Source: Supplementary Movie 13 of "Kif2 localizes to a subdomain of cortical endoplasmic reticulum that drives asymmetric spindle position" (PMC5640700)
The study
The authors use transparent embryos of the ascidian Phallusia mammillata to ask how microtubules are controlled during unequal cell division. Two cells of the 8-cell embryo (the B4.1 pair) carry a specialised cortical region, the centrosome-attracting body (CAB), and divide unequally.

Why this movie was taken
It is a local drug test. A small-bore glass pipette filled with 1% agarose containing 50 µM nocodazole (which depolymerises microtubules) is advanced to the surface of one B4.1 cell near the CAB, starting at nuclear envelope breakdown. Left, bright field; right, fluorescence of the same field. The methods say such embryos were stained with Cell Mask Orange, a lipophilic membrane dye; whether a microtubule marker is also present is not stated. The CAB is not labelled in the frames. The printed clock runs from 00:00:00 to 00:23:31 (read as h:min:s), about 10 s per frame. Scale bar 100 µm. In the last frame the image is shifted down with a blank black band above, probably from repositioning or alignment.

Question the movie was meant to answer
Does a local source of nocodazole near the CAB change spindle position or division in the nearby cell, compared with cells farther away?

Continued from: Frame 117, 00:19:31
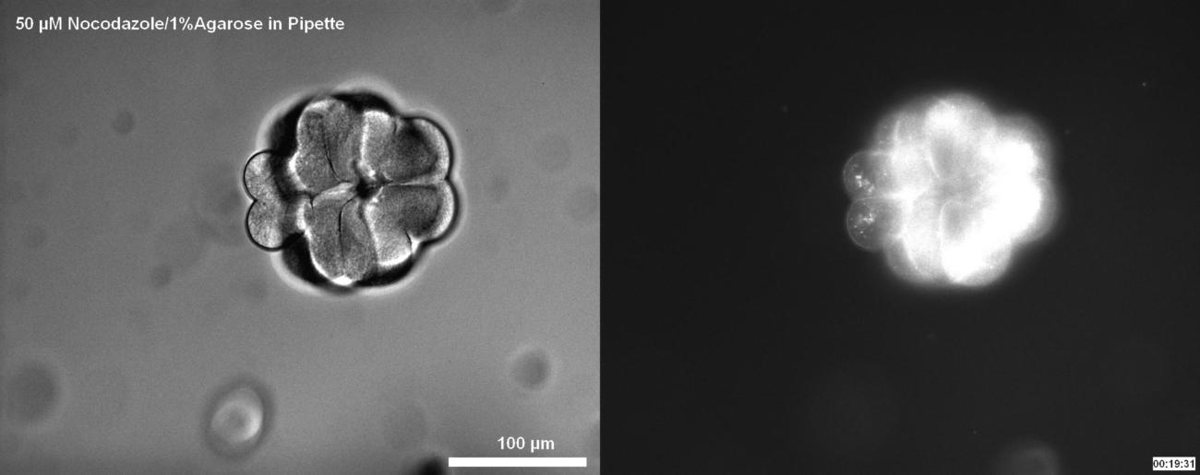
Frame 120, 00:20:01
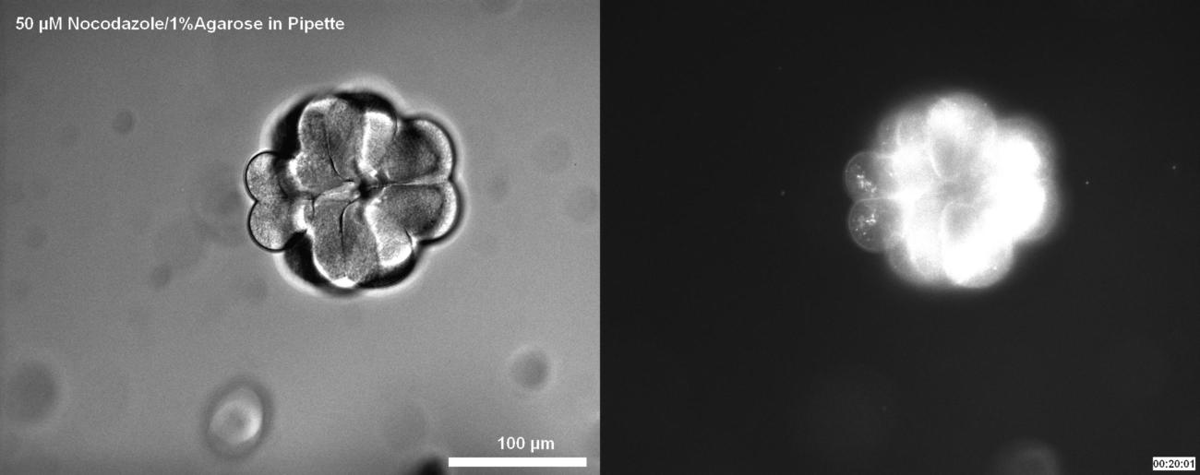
The embryo keeps rounding up after cleavage: over these 30 s the anterior clefts deepen by roughly a micrometre, to about 4–5 µm below the overall outline, as the anterior daughters bulge. This is what strong cortical tension at the end of cytokinesis would do. In an unmanipulated embryo of the same study (Supplementary Movie 1), the 16-cell blastomeres likewise round up and separate by deep clefts after dividing, so it need not involve the drug.

Both posterior lobes keep their rounded shape, similar size and internal puncta, moving only with the slight drift of the whole embryo. The nocodazole-exposed cell's furrow has now lasted about 3.5 min since its first clear indentation, with no widening or regression. In other animal cells, losing midzone microtubules late in cytokinesis can let a furrow relax, so this persistence suggests that any drug remaining about eight minutes after withdrawal is not disrupting this stage. It does not show that the final membrane cut has occurred.

The fine line running inward from one anterior cleft looks slightly longer and clearer by 20:01, which may be the new cell boundary consolidating, but a small focus change would look alike.

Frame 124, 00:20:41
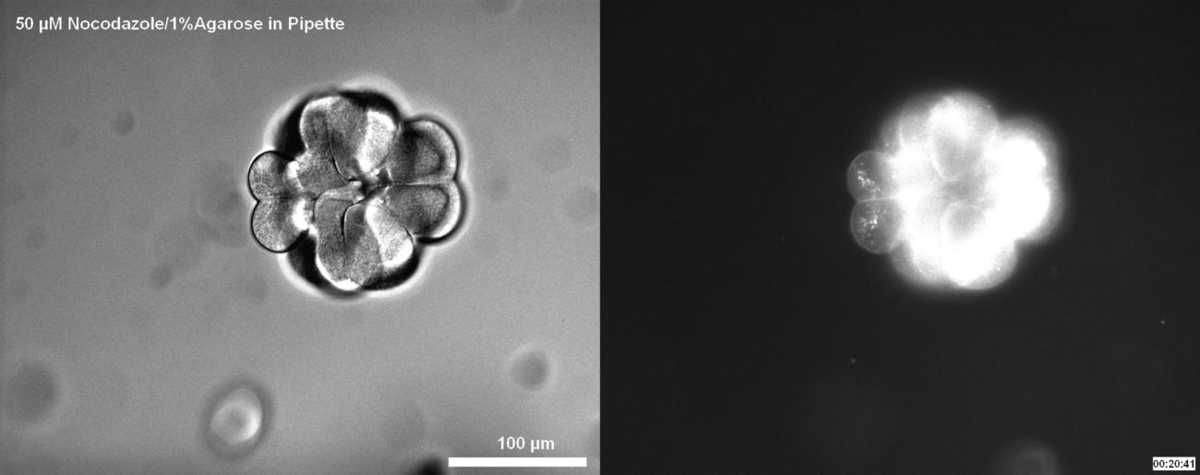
The anterior daughters continue to round up, their clefts deepening by up to about 1 µm more over these 40 s, while the posterior lobes hold. Both lobes stay rounded, similar in size and filled with membrane-dye puncta, moving only with the embryo's slight drift. The exposed cell's furrow has now lasted about four minutes. From their position and size, the lobes are probably the B5.2 cells, which in ascidians inherit the CAB and its maternal RNAs and are the germline cells of the 16-cell stage (PMC5927453), although CAB inheritance cannot be tested here.

The boundary between the two lobes looks slightly clearer along the midline, and the central junction among the larger cells looks more open. Cells that round up would pull away from each other at the centre, and a gap opens there at this stage in the unmanipulated embryo too (Supplementary Movie 1), but cell texture shifts as well, so a small focus change may contribute. The stable symmetry adds no new evidence for a lasting nocodazole effect.

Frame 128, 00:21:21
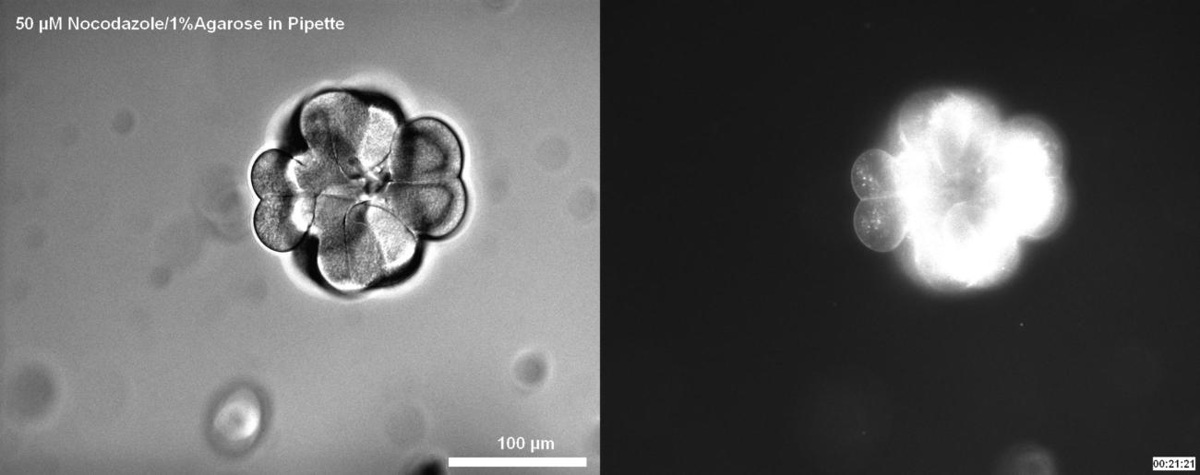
The posterior lobes remain rounded, similar in size and in place beside the midline, so the exposed cell's unequal division has held for nearly five minutes with no sign of furrow regression. The membrane-organelle puncta inside both lobes become weaker, by roughly a fifth to a quarter in contrast, without measurably spreading. Asters do shrink and release organelles as cells enter interphase, but most of the weakening appears between 20:51 and 21:11, when cell texture also changes, so refocusing probably explains much of it. Because both lobes share it, it is not a drug signature.

The larger cells are still rounding: the anterior clefts reach their deepest, about 5–6 µm, by 21:21, and dark borders become clearer where the lobes join the larger cells, especially on one side. Finer seams between the lateral blastomeres come partly with the focus step and do not show the neighbours pressing together. The central junction looks narrower again, so focus affects how open it appears. Complete membrane separation still cannot be confirmed.

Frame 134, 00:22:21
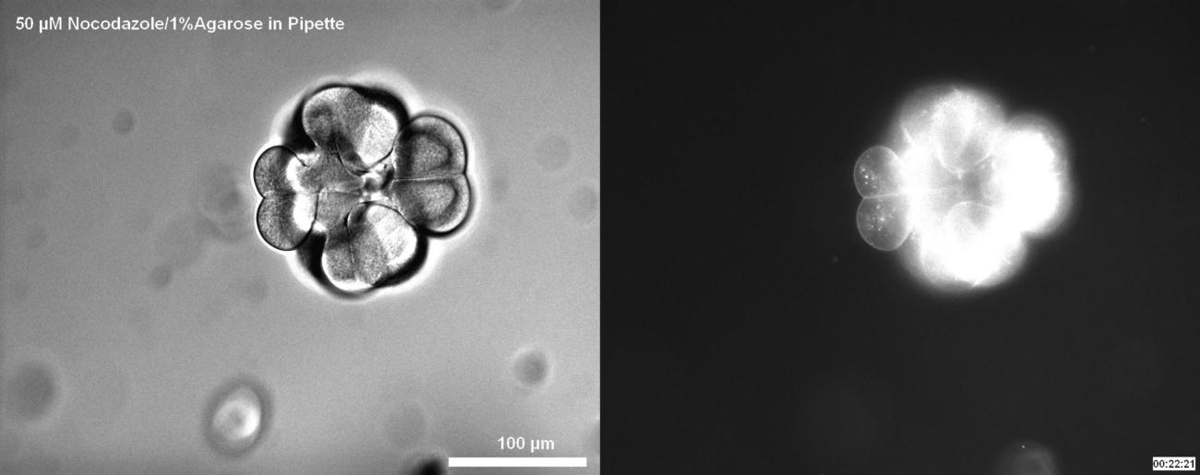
The cleaved embryo keeps its arrangement. Both posterior lobes remain similar in size and beside the midline almost six minutes after the exposed cell's first clear indentation, so there is still no sign of its furrow relaxing or of a lasting drug effect on division asymmetry. The anterior clefts have stopped deepening, so the rounding that followed cleavage appears to have reached its limit.

Inside both lobes, individual membrane-organelle puncta are crisp again and the membrane outlines are sharp. The puncta regain some of their contrast and are spread over about the same area as before, so this shows no clear release of organelles from disassembling asters; the earlier fading probably came largely from focus. Both lobes share it, so it does not suggest a nocodazole response.

The membrane between the lobes is traceable further inward, and the lateral blastomeres show clearer curved inner borders. Bright-field texture changes again by 22:21, so focus probably contributes.

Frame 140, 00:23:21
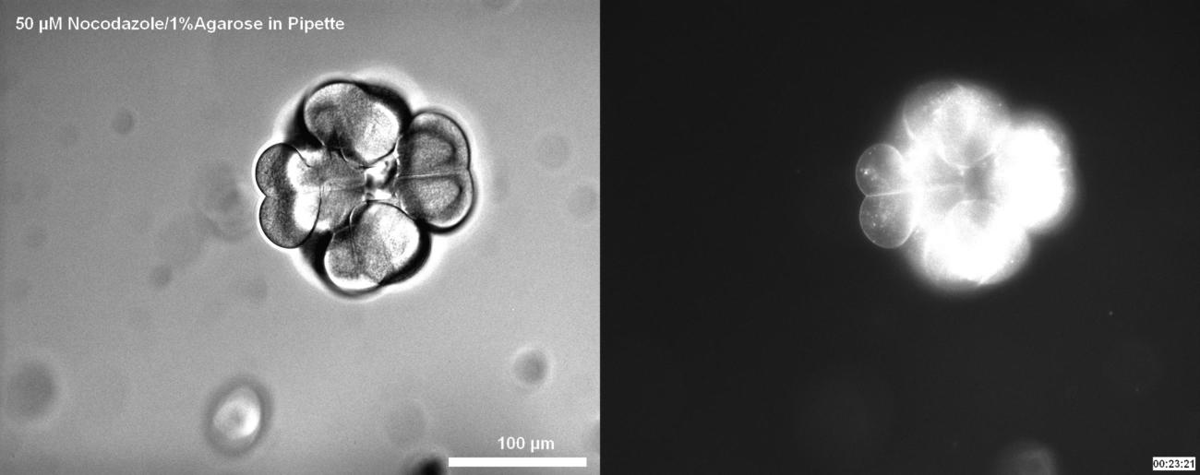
The embryo keeps its cleaved arrangement. Both posterior lobes stay rounded beside the midline nearly seven minutes after the exposed cell's first clear indentation, and its furrow has not relaxed. The membrane between the lobes can now be followed almost continuously toward the central junction, which fits a stable sister-cell boundary but does not show that either lobe is cut off from its larger sister.

The membrane-organelle puncta fade unevenly. The untouched cell's lobe loses most of its bright puncta around 22:51 to 23:01, while the exposed cell's lobe still holds a small bright group at 23:21. Bright-field texture shifts at the same time, and a slight tilt could put the lobes at different depths, so I would not read this as a drug difference.

The central gap between the larger cells widens by 22:51 and stays open. The cells may be held rounded away from the centre, as they are after the same cleavage in the unmanipulated embryo (Supplementary Movie 1), but focus may still affect how wide the gap looks.

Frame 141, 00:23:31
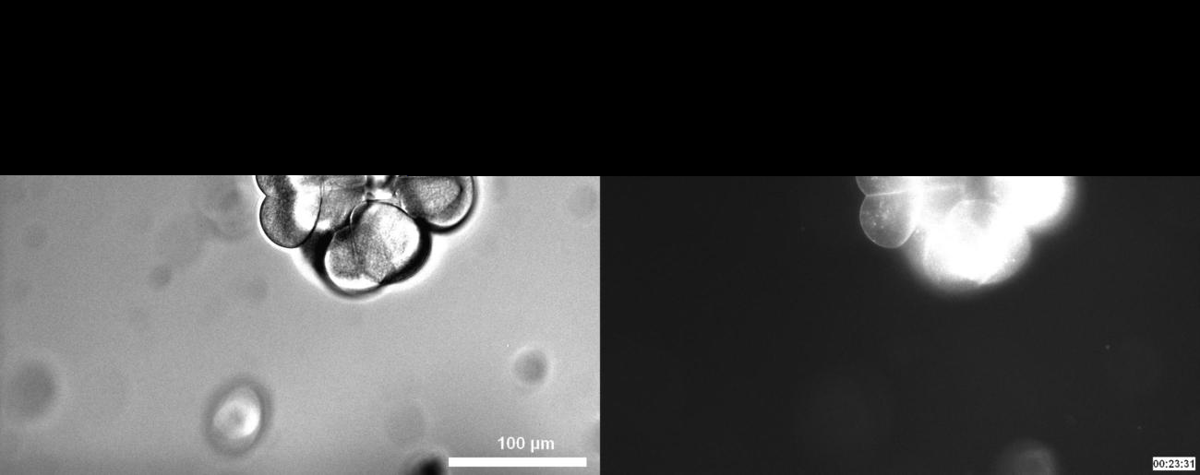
The embryo shows no biological change over these last 10 s. The embryo and nearby debris keep their places while a blank band hides one side, so this is lost image area rather than cell movement. The one posterior lobe still largely visible stays rounded and joined to its neighbours as before, the adjacent lateral blastomere keeps its shape, and the visible part of the central gap is unchanged. The sister lobes can no longer be compared.

The movie therefore ends with both B4.1 cells having furrowed unequally, the exposed one about 1.5 min later. Local nocodazole did not abolish division or its asymmetry. The exposed spindle did approach the tip and CAB corner sooner than its sister's, and its pole ended a few micrometres closer, but the sister's pole made a similar approach by itself. If microtubule shortening draws a pole closer, drug and CAB would have acted in the same direction here, so this movie alone cannot separate them. Microtubule loss and complete cell separation were never directly visible.

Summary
In ascidians, each B4.1 cell's CAB draws one spindle pole toward the posterior cortex beside the midline, so the furrow forms off-centre and cuts off a small daughter. At 00:00 both B4.1 cells are undivided, with membrane-dye puncta clustered probably around spindle poles. The nocodazole pipette touches one cell where the CAB is expected between about 00:20 and 00:41, denting it, and is withdrawn by 11:51. Throughout contact the exposed cell keeps paired clusters. From about 05:00 both posterior poles approach the midline corner: by 10:31 the exposed one has gone from about 26 to 14 µm, the sister's from about 29 to 22 µm, reaching 18–19 µm by about 12:30. The exposed pole's position survives the recoil at 11:51, so the dent did not create it. The untouched sister begins furrowing at about 13:30–15:01, and the exposed cell is clearly indented at about 16:31. By 18:01 each carries a rounded posterior lobe about 35 µm across, while other blastomeres cleave too and then round up, their clefts deepening until about 21:20. The lobes persist, without visible regression, to 23:21; at 23:31 a blank band hides part of the embryo.

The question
Partly. Local nocodazole did not prevent division or abolish its asymmetry: the exposed cell keeps paired poles (10:31) and forms a lobe similar in size to its sister's (18:01–22:21). Its spindle did move toward the source, earlier than the sister's and with more of the whole spindle following, and its posterior pole ended about 4–6 µm nearer the midline corner. That direction fits extra microtubule shortening helping the CAB. However, the poles already differed by about 3 µm at the start, the sister covered a similar distance later, and drug, pipette contact and CAB all lie at the same place. Its furrow came about 1.5 min later (15:01–16:31), longer than the roughly 20 s between sisters in one unmanipulated embryo (Supplementary Movie 1). Microtubules and drug entry were not visible, furrowing followed withdrawal, and no drug-free pipette control appears, so an enhanced shift is suggested by one embryo but not shown to be caused by the drug.

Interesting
First, both B4.1 spindles may be tilted: at 12:01 posterior clusters faded while inner ones sharpened. CAB pulling or cell shape could orient them in depth. Moderately sure. Test with three-dimensional imaging of labelled microtubules and CAB, with and without CAB ablation.

Second, membrane-organelle clusters at the poles persisted through about eleven minutes beside nocodazole. Pole-proximal microtubules may resist, organelles may cohere without them, or little drug may have entered. Sure of persistence, unsure of cause. Test by co-imaging microtubules and ER with a diffusible tracer in the pipette, across doses.

Third, the exposed spindle arrived early but its cell furrowed late: its pole settled by 10:31, while the sister's was still moving and yet indented first. Position and cytokinesis timing may respond separately, with contact or drug delaying the furrow. Sure of the order, unsure of cause. Test with drug-free pipettes at the CAB and drug pipettes placed opposite it, comparing both timings with untouched sisters.

